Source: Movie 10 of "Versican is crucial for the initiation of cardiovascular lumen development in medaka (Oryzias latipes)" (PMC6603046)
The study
The authors isolated a recessive medaka (Oryzias latipes) mutant, lht, in an ENU screen for embryonic cardiovascular defects. It carries a mutation in the 3′UTR of the versican gene. They compare heart and blood vessel development in mutant and wild-type embryos.

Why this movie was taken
To follow endothelial behaviour in the large yolk sac vessels (common cardinal veins), which connect the heart and embryonic veins. This is a living lht embryo; a separate movie shows wild type. Tg(fli1:GFP) labels endothelial cells, including those lining the heart (green). Single panel. Embryos were dechorionated, anaesthetised with tricaine and embedded in agarose at 36 h post-fertilization, at 28 °C. The methods give projected z-stacks every 20 min for 14 h (10× objective), exported at 4 frames per second; the file's frame count does not clearly match this. The methods say confocal, the results multiphoton. No printed clock or scale bar.

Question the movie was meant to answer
How do GFP-labelled endothelial cells move and arrange themselves over time in this mutant, and what vessel structure results?

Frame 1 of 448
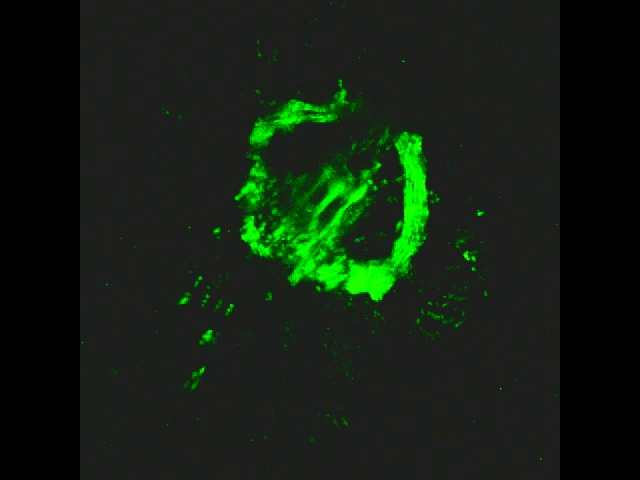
Endothelial cells are being followed as they line the common cardinal veins, the paired channels that carry embryonic venous blood over the yolk to the heart's inflow end. In zebrafish, these veins begin as open-ended tubes and reach the heart by collective migration of an endothelial sheet (PMC13404086). The cells move through extracellular matrix, where versican, a proteoglycan that binds hyaluronan, helps set hydration, adhesion and space for migration. The lht mutation lies in the versican 3′UTR, so it may alter how much versican is made rather than the protein itself. The movie asks whether endothelial cells can still assemble a proper vein in that setting.

At the start, fli1:GFP-positive cells form an incomplete ring around the embryo's head, probably the left and right veins seen together. One side is a compact, broad band joining a dense cluster, while the opposite side is patchier and an opening remains. The paired strands inside the ring are probably early head vessels or other fli1-expressing head tissue. Beyond the ring, small GFP-positive groups lie over the yolk. Several look like the same cell repeated at a small offset, because the specimen was still moving during this scan, so their number and the band's width are overstated. The wild-type movie also begins with two arcs, patchy near the heart and open toward the trunk, so this pattern is not in itself abnormal.

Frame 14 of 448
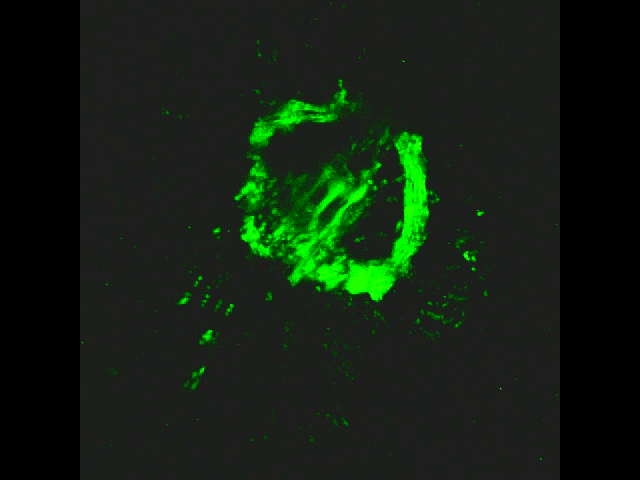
The endothelial cells show no detectable movement or rearrangement over this interval. The aligned band, the dense cluster, the paired strands in the head, and the scattered GFP-positive groups beyond the ring all keep the same outlines, and the gaps in the ring neither close nor widen.

This is not evidence that the mutant cells have stalled. Even the fine speckle is identical, which a fresh scan of living tissue would not reproduce. Both frames therefore probably show the same z-stack, repeated when the movie was exported. Whether reduced or altered versican slows migration, or leaves the cells moving but unable to join into a continuous vein, can only be judged once a new time point appears.

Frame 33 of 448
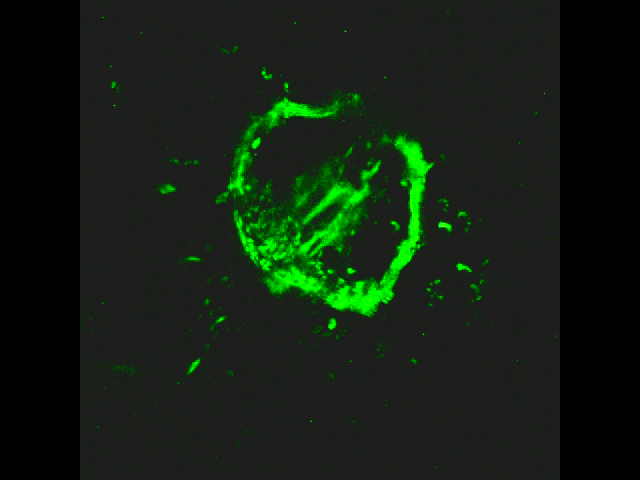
The endothelial cells are rearranging: across two new time points the ring's patchy side draws into a thinner, more continuous line. The dense cluster spreads along the ring, and the opposite band becomes slimmer. The whole embryo also settles slightly, the head strands shifting with the ring, so part of the line's displacement is not migration, and part of the band's narrowing reflects a steadier scan. What remains looks more like cells redistributing and aligning along an existing border than new cells arriving, so the mutant cells are probably not immobile.

Between that thin line and the paired head strands, a patch of finely speckled GFP-positive cells comes into view. From its place, where the two veins should meet the heart, it is probably the developing endocardium.

One gap in the ring, beside the trunk end of the narrowed band, stays open. Beyond the ring, the repeated groups resolve into separate, compact or elongated cells, but none can be followed into the ring and no sheet forms over the yolk. Altered versican might weaken the adhesion or cues that direct outward spreading, but that needs the wild-type comparison.

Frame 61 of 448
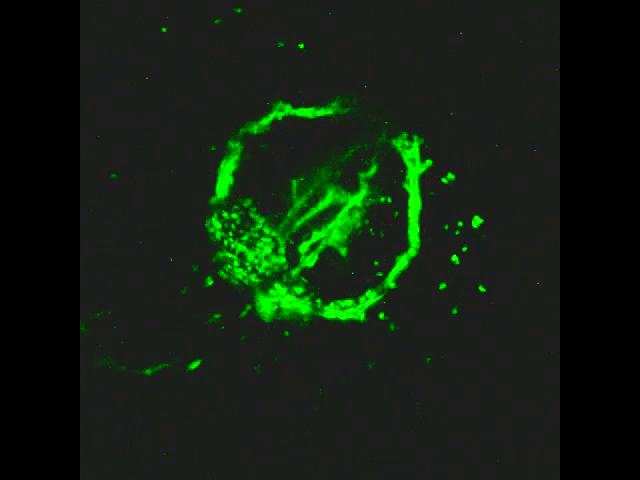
The ring is being remodelled unevenly rather than closing into one smooth vessel wall. A speckled, rounded domain beside the paired strands enlarges and bulges outward, replacing the thin line of endothelium that had bounded it. It is probably the GFP-lined inflow end of the heart: tissue that beats during scanning breaks into fragments, so its speckle need not mean separate cells. The continuity I described on that side did not last.

The neighbouring endothelium thickens into a short segment farther out, while the opposite band stays slim, with a small side projection and a frayed end. The gap beside it remains open. Growth of the heart could be pushing the border outward, as could endothelial migration.

Over the yolk, the scattered cells beside the slim band now look rounder, and a brief row of elongated cells leading from it is gone, suggesting motile cells without stable contacts. On the other side, one elongated cell holds its place as a thin strand becomes clearer nearby, possibly an early vessel. No sheet has formed.

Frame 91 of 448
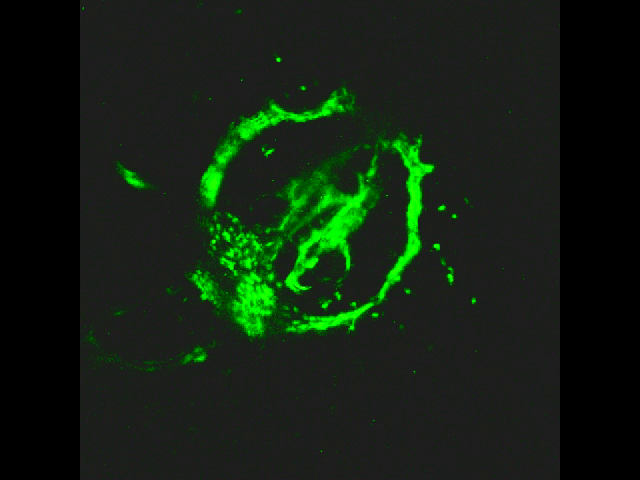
The endothelium joins up on one side of the ring while staying open elsewhere. Next to the speckled domain, two formerly separate segments meet and now form one curved wall, probably as neighbouring cells lengthen and make contact. The mutant cells can therefore still build continuous lining locally. On the opposite side, the band thins again where it approaches the dense cluster, leaving a weak link, and the gap at its other end persists. The cluster first rounds up, then lengthens and breaks into speckle, more consistent with pulsating heart tissue than with migrating cells.

The paired strands inside the ring thicken and extend two curved prongs around a rounded space, resembling vessel outgrowth. They stay sharp and branch, which fits head vessels, and the rounded space is probably an eye: in the wild-type movie similar prongs grow around both eyes. Fli1 reporters in zebrafish also mark neural-crest mesenchyme of the pharyngeal arches (PMC9590009), so the strands need not all be endothelium.

Over the yolk, a spindle-shaped cell comes into view, perhaps migrating or entering the imaged depth, but scattered cells still form no sheet.

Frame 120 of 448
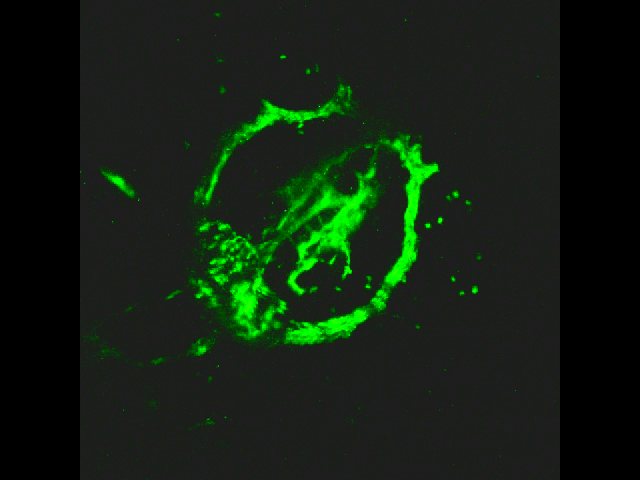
The endothelial border keeps changing thickness without closing, in what looks like a single new time point. The band that had thinned toward the dense cluster is now broad again, while the opposite wall, above the speckled domain, narrows to a slim line. The weak link I described was therefore temporary. Such quick reversal fits a pliable wall that is stretched, folded or tilted by pulsation better than cells being lost and replaced, and fine cross-stripes in the thickened part support motion during scanning. Cell shape change could still contribute. The gap at the band's far end remains open.

Over the yolk, the spindle-shaped cell has shifted away from the ring while staying elongated, so at least one cell probably migrates actively, though not toward the vessel. The rounded cells on the other side have changed positions but remain separate. Inside the ring, the probable head vessels show fine bridges between their strands, perhaps new endothelial connections.

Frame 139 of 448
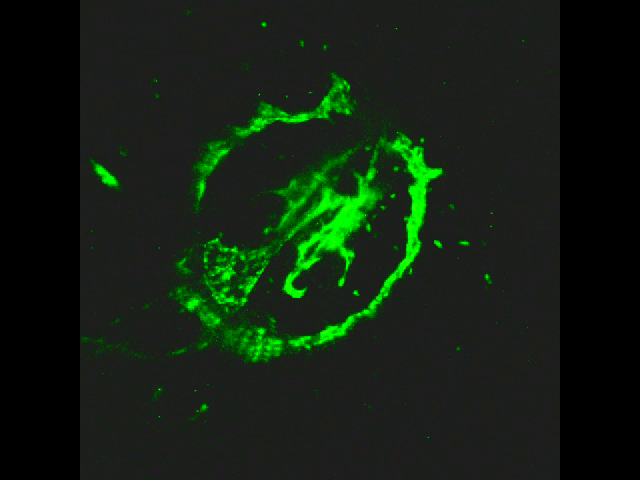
The heart region resolves into two parts over what look like two new time points. The speckled domain contracts into a funnel-shaped mesh that tapers toward the probable head vessels, while the dense tissue beside it separates into a segment at the end of the endothelial band. The funnel is probably endocardium, and the segment perhaps the venous inflow; its regular cross-stripes suggest that it is beating. This makes my earlier label of the whole speckled domain as inflow look too broad, although a different beat phase or depth could also change its outline.

The band narrows again, then stays slim, consistent with a wall that deforms rather than loses cells. The opposite wall becomes patchier and the gaps remain, so the endothelium still has no closed border. The hooked head-vessel prong persists and thickens, supporting a stable vessel. Over the yolk, the spindle-shaped cell shortens and shifts farther from the ring, strengthening the case for migration, while the scattered cells still assemble no sheet.

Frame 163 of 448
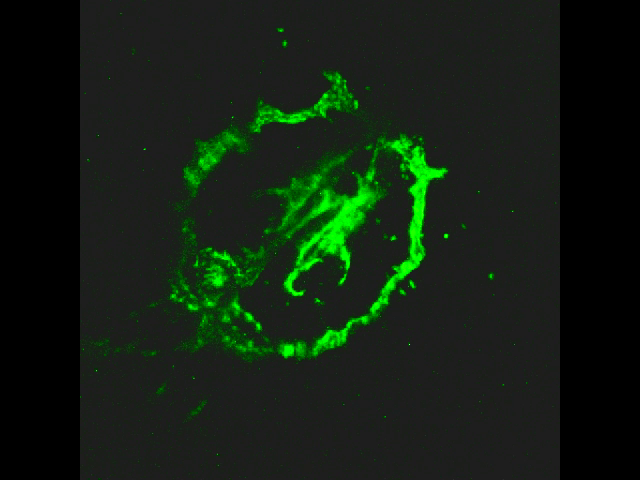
The endothelial border is still being reshaped rather than sealed. The wall opposite the band pinches to a narrow, dim junction that divides it into two segments. The one nearer the heart broadens and bulges outward, and a faint, dotted trail runs from it toward the heart. The trail could be thin endothelium beginning to bridge that gap, or wall blurred by pulsation.

Where the band meets the heart, the dense, striped segment opens into two diverging rows, as if the lining surrounds a widening channel. This is probably the venous inflow, though a different beat phase could produce the same change; the funnel-shaped endocardium has likewise changed into a rounded, coiled outline. Farther along, the band kinks outward and a few small GFP-positive bodies lie just outside it, either loosely attached cells or passing ones.

The head vessels barely change, so the embryo itself has not shifted much. The spindle-shaped cell is not visible in this single scan; it may have dimmed or slipped out of the imaged depth, so its loss does not show that it migrated away. Still no sheet spreads over the yolk.

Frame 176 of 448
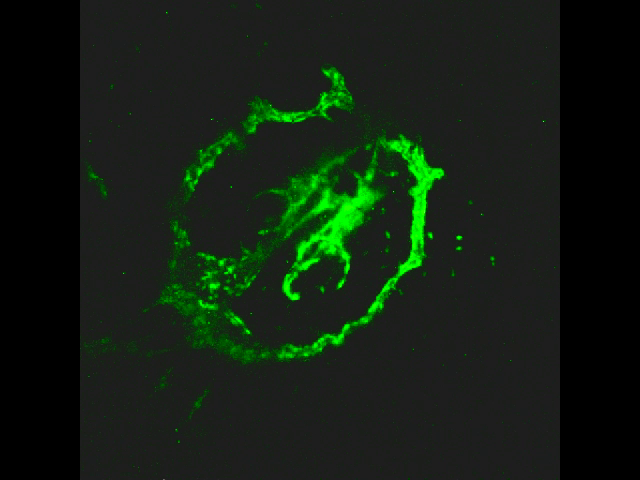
The endothelial lining makes a small adjustment, in what appears to be a single new time point. The band stays slim and smooths along its lower stretch, yet its outward kink and side projection persist. Those features are therefore probably real bends in the wall, perhaps points of anchorage, rather than passing effects of pulsation. In the opposite wall, the bulged segment narrows, and the dotted trail toward the heart gathers into a patch that faintly links wall and heart. The junction beside the bulged segment is thin but still carries signal, so this side is weakly joined rather than broken.

The probable inflow loses its striped, two-row form and becomes diffuse, while the coiled endocardium spreads into loose speckle. Such reversals favour beating over growth, so the widening channel I suggested is not supported.

The small GFP-positive bodies outside the band have changed places without joining it, so they are more likely motile cells than attached endothelium; in zebrafish, a fli1a reporter also marks some macrophages and neutrophils on the yolk (PMC12010910). The spindle-shaped cell reappears over the yolk beyond the opposite wall, dimmer and thinner but with nearly the same place and orientation. It is therefore probably the same cell, but no sheet forms.

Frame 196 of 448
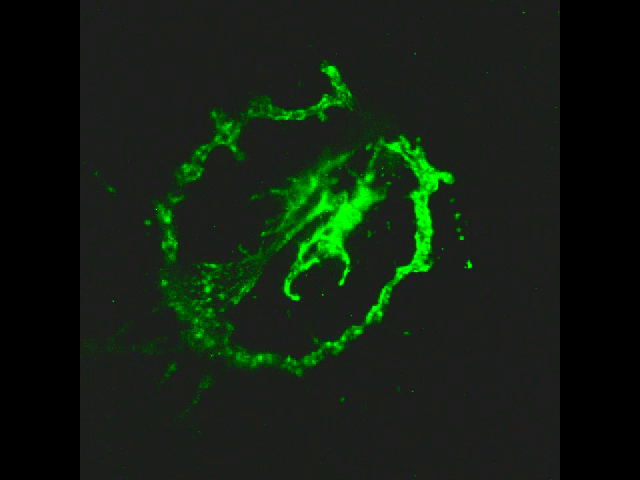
The endothelial ring widens modestly, with cells on several sides shifting away from the embryo across two new time points. The kinked band, the stretch below it and the opposite wall all move outward, while the head vessels barely change, so drift of the whole embryo is unlikely. Active migration could drive this, as could stretching by blood pressure or a growing heart. The band's kink moves too and its side projection lengthens, so the kink is probably not the fixed anchorage I suggested.

In the opposite wall, a branched node of endothelium now spans the weak junction between its segments. The patch near the heart lengthens into a beaded strand with dim links between beads, so this wall runs faintly unbroken from the trunk to the heart. The mutant cells can therefore assemble a continuous, if thin, border while spreading. The opening at the band's far end, toward the trunk, remains.

The endocardial mesh again tapers toward the head vessels, supporting a recurring beat shape. Small bodies outside the band regroup into a loose row, and no sheet forms over the yolk.

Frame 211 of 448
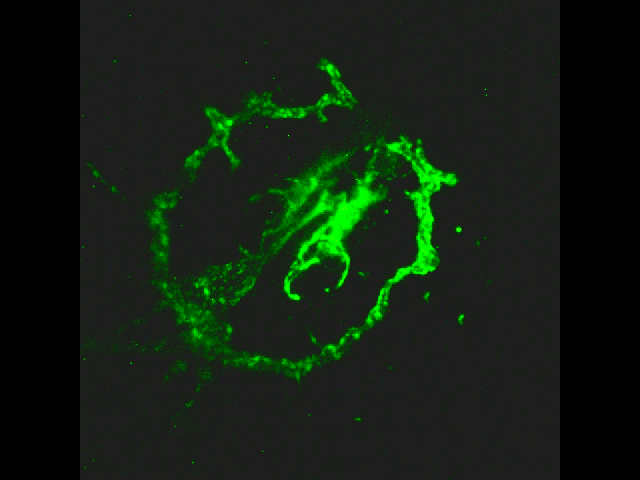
The endothelium gains continuity at one point of the opposite wall while losing ground at another, within what looks like a single new time point. The beaded strand near the heart fills in and shifts outward, now running almost unbroken to the probable inflow, as if neighbouring cells had spread and made contact. At its other end, a small gap opens between it and the branched node's segment, so outward movement may be pulling loosely joined cells apart. Pulsation could also blur the beads together.

The branched node persists as a sharper, four-armed shape, its inward arm longer and thinner. This suggests active endothelial protrusion rather than passive deformation, though no arm reaches a new partner.

The kinked band also keeps moving outward while the head vessels hold still, so both sides of the ring spread together. The endocardial mesh becomes more compact, probably another beat phase. Outside the band, the row of small bodies disperses into separate ones, supporting motile cells without stable contacts. The gap at the band's far end stays open.

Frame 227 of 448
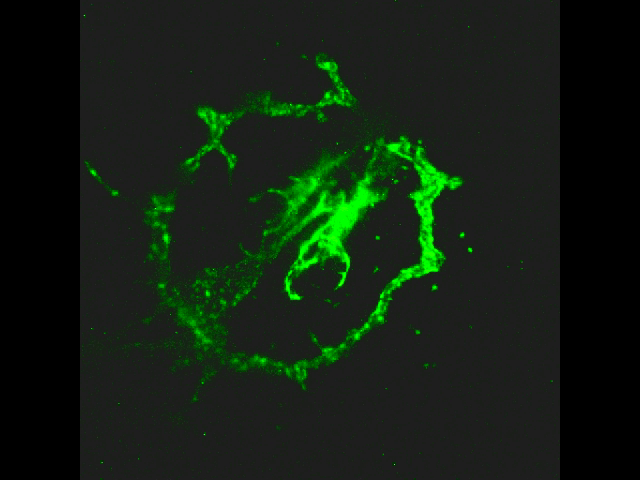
The endothelial cells keep changing shape along a border that stays open, in what looks like a single new time point. The branched node shifts slightly outward, and its two inner arms thin into a clear fork with small swollen tips. This supports active protrusion, although the arm nearest the next segment still stops short of it. That segment, the strand near the heart, breaks up into beads again, so the filling-in I described did not last. Weak cell contacts would explain this, as would pulsation blurring a thin wall.

The band is steadier: its kink creeps outward, the stretch beneath it becomes broader and smoother, and a short spur farther along lengthens toward the yolk. Its cells are probably better connected than those opposite. Beyond the opposite wall, an elongated cell becomes more distinct but remains separate from it. The small bodies outside the band have moved again, while the head vessels hold still and the endocardium looks more diffuse, probably another beat phase.

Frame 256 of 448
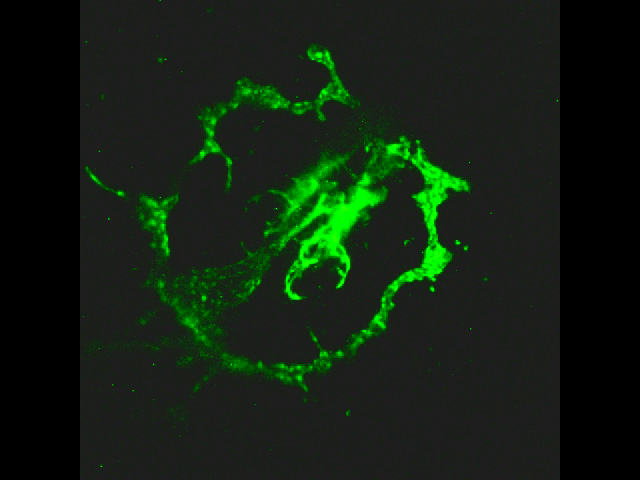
The endothelium keeps spreading outward, but the wall opposite the band becomes less continuous as its cells gather into separate clusters, over what look like two new time points. The beaded strand near the heart compacts into a forked segment, and the gap between it and the branched node roughly doubles. Its link to the probable inflow grows dim but is not clearly lost. Its cells probably contract or pull together while holding too weakly to their neighbours on the node's side.

The segment beyond the node bulges farther over the yolk, and the node's longest arm extends and loses its swollen tip, consistent with active protrusion. The elongated yolk cell now ends close to the forked segment's outer tip, a possible contact in the making.

The band thins between its kink and side projection as both move outward, as if stretched, and its lower stretch narrows too, so the broadening I noted did not last. From that lower stretch a thin spike extends inward toward the head, so protrusion is not confined to the outward direction. Steady head vessels argue against whole-embryo drift. Disturbed matrix could favour such clustering over sheet-like spreading, but that needs the wild type.

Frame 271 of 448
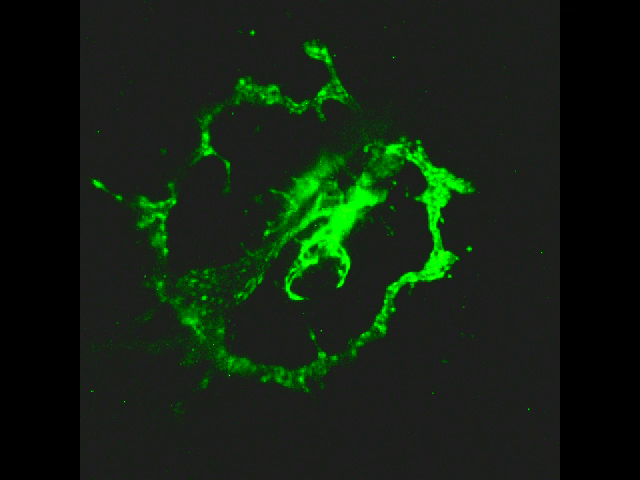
The endothelial cells keep pulling outward on both sides of the ring, and the wall thins where it is drawn out, in what looks like a single new time point. At the band's kink, cells shift farther over the yolk and form a pointed outer edge, while the side projection lengthens; the stretch between them remains a slim cord. Head vessels stay still, and the heart mesh keeps nearly the same shape, so embryo drift or beat phase explains this poorly. Active migration at these outer points, with followers under tension, is likely, though blood pressure could contribute.

In the opposite wall, the bulged segment thins toward the branched node, whose long arm still meets nothing. The forked segment near the heart opens into a looser mesh and its inner arm reaches up, so its compaction was not lasting, and it narrows the gap to the node without closing it. The elongated yolk cell shortens and its outer tip rounds, but a small gap still separates it from the fork, leaving the contact I suggested unconfirmed.

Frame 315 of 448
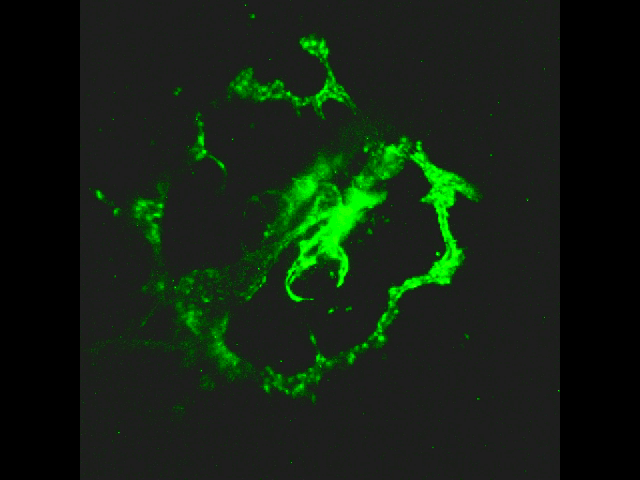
The endothelium is separating further into islands on the wall opposite the band, across two new time points. First the thin link between the bulged segment and the branched node fades and parts, adding a second break to the one between node and forked segment. The node's long inner arm stays in place but bends and dims near its tip; it has made no lasting contact so far. The forked segment near the heart loses its upward arm and rounds up as it shifts outward. The cells probably keep migrating and pulling while their contacts fail, although thin links can also dim below detection.

The band behaves differently: its kink and slim cord move farther over the yolk without breaking, suggesting stronger cell contacts. Its lower end nonetheless becomes faint where it meets the probable inflow, perhaps through stretching or a different beat phase.

The elongated yolk cell now looks like two separate bodies, possibly a division or a faded bridge, and neither clearly touches the fork. Small GFP-positive bodies also appear near the steady head-vessel prongs, probably motile cells.

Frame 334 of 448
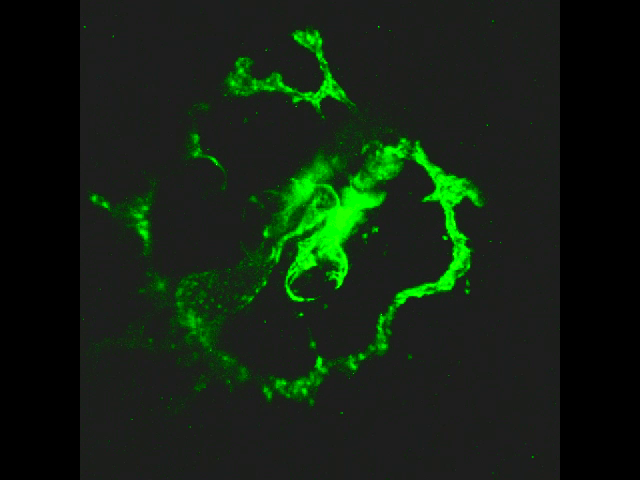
Endothelial cells keep moving outward over the yolk, and the band and the opposite wall respond differently across two new time points. At the band's kink, cells advance and the cord next to it becomes smoother and denser, while the stretch toward the heart thins and turns beaded. Cells there are probably being stretched or redistributed, though they still hold together.

In the opposite wall, the bulged segment moves outward with its end curling into a hook and the link behind it thinning. The branched node's upper arm shortens to a stub, and a faint body now lies free between that stub and the hook, as if the arm had parted. Its inner arm stays sharp and curved. The two yolk bodies appear as one elongated cell again, making division unlikely, and a faint trail nearly joins it to the segment near the heart, possibly the start of contact. The breaks between segments remain.

The endocardium returns to its tapered funnel, probably another beat phase, and the head-vessel prongs hold still.

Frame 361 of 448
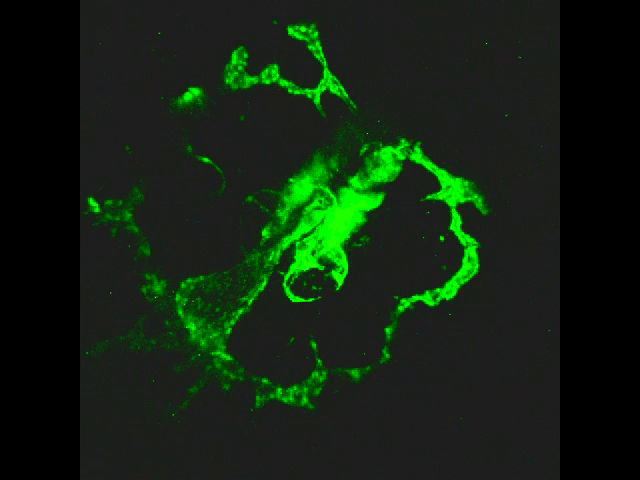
The endothelial band is thinning locally under the same outward pull, across two new time points. Its kink advances over the yolk while the beaded stretch toward the probable inflow first keeps its double row of cells, then thins to a thread. Dim signal still runs along the whole thread and on to the inflow, so the band is attenuated rather than broken. Cells there are probably being drawn out between a moving kink and the heart, so my idea that this side has durably stronger contacts needs testing as the pull goes on.

In the opposite wall, the branched node splits up: the free body beyond its upper arm condenses, brightens and shifts slightly outward, while the node's center dwindles to the thin curved arm. Cells of the node are therefore probably separating rather than simply retracting. The segment near the heart loosens toward the elongated yolk cell, leaving almost no gap, so contact is plausible.

The endocardial funnel keeps its shape with a cleaner edge, and the head vessels hold still.

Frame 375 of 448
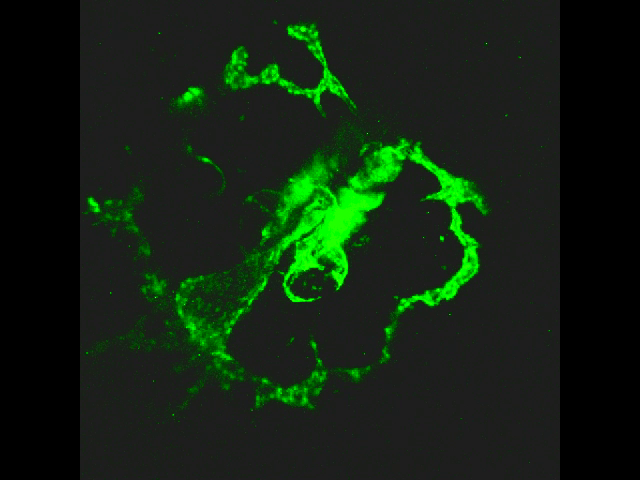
The endothelial cells show no detectable movement or reshaping over this interval. The kinked band, its beaded thread toward the probable inflow, the thin curved arm with its separated compact body, and the loose segment beside the elongated yolk cell all stay as they were.

This does not mean the mutant endothelium has settled. The endocardial funnel keeps the same outline and fine speckle, which a beating heart would be unlikely to reproduce in a fresh scan, so this is probably the same time point held in the movie. It therefore cannot show whether the thread is about to part or hold, and the near-contact with the yolk cell is likewise neither confirmed nor lost. At this time point one wall is a set of separate segments, while the band remains joined through a thin thread, and no sheet covers the yolk.

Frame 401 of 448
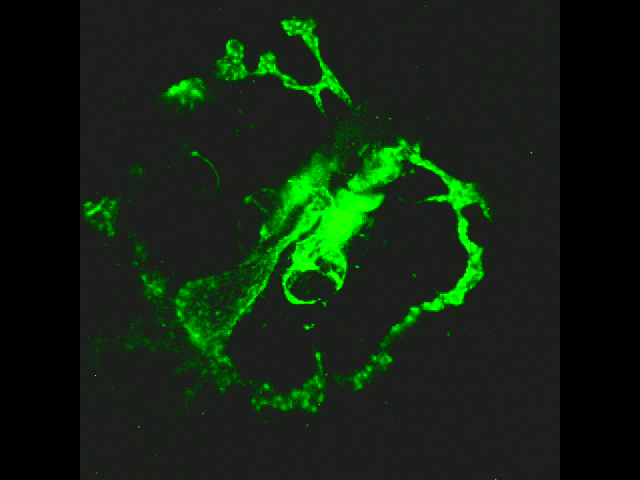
The endothelial cells pull the lining outward and taut, and cells bunch into clusters on both sides of the weakened links, across two new time points. In the band, the inward corner above the beaded thread narrows first, leaving only a dim bridge between thickened endothelium and a regrouping row of cells nearer the inflow. The upper part then draws out again along a straighter path and that bridge brightens, while the lower row keeps only a faint link toward the inflow. Tension between the moving outer wall and the heart probably straightens the thread, and its cells contract or regroup where contacts weaken.

In the opposite wall, the loose segment and elongated yolk cell gather into one compact mesh farther out, strengthening the case for contact, while the cells trailing toward the heart fade to isolated dots. The body separated from the branched node broadens and shifts outward without joining its neighbour, and the thin curved arm is left behind. The steady head-vessel prongs make whole-embryo drift unlikely.

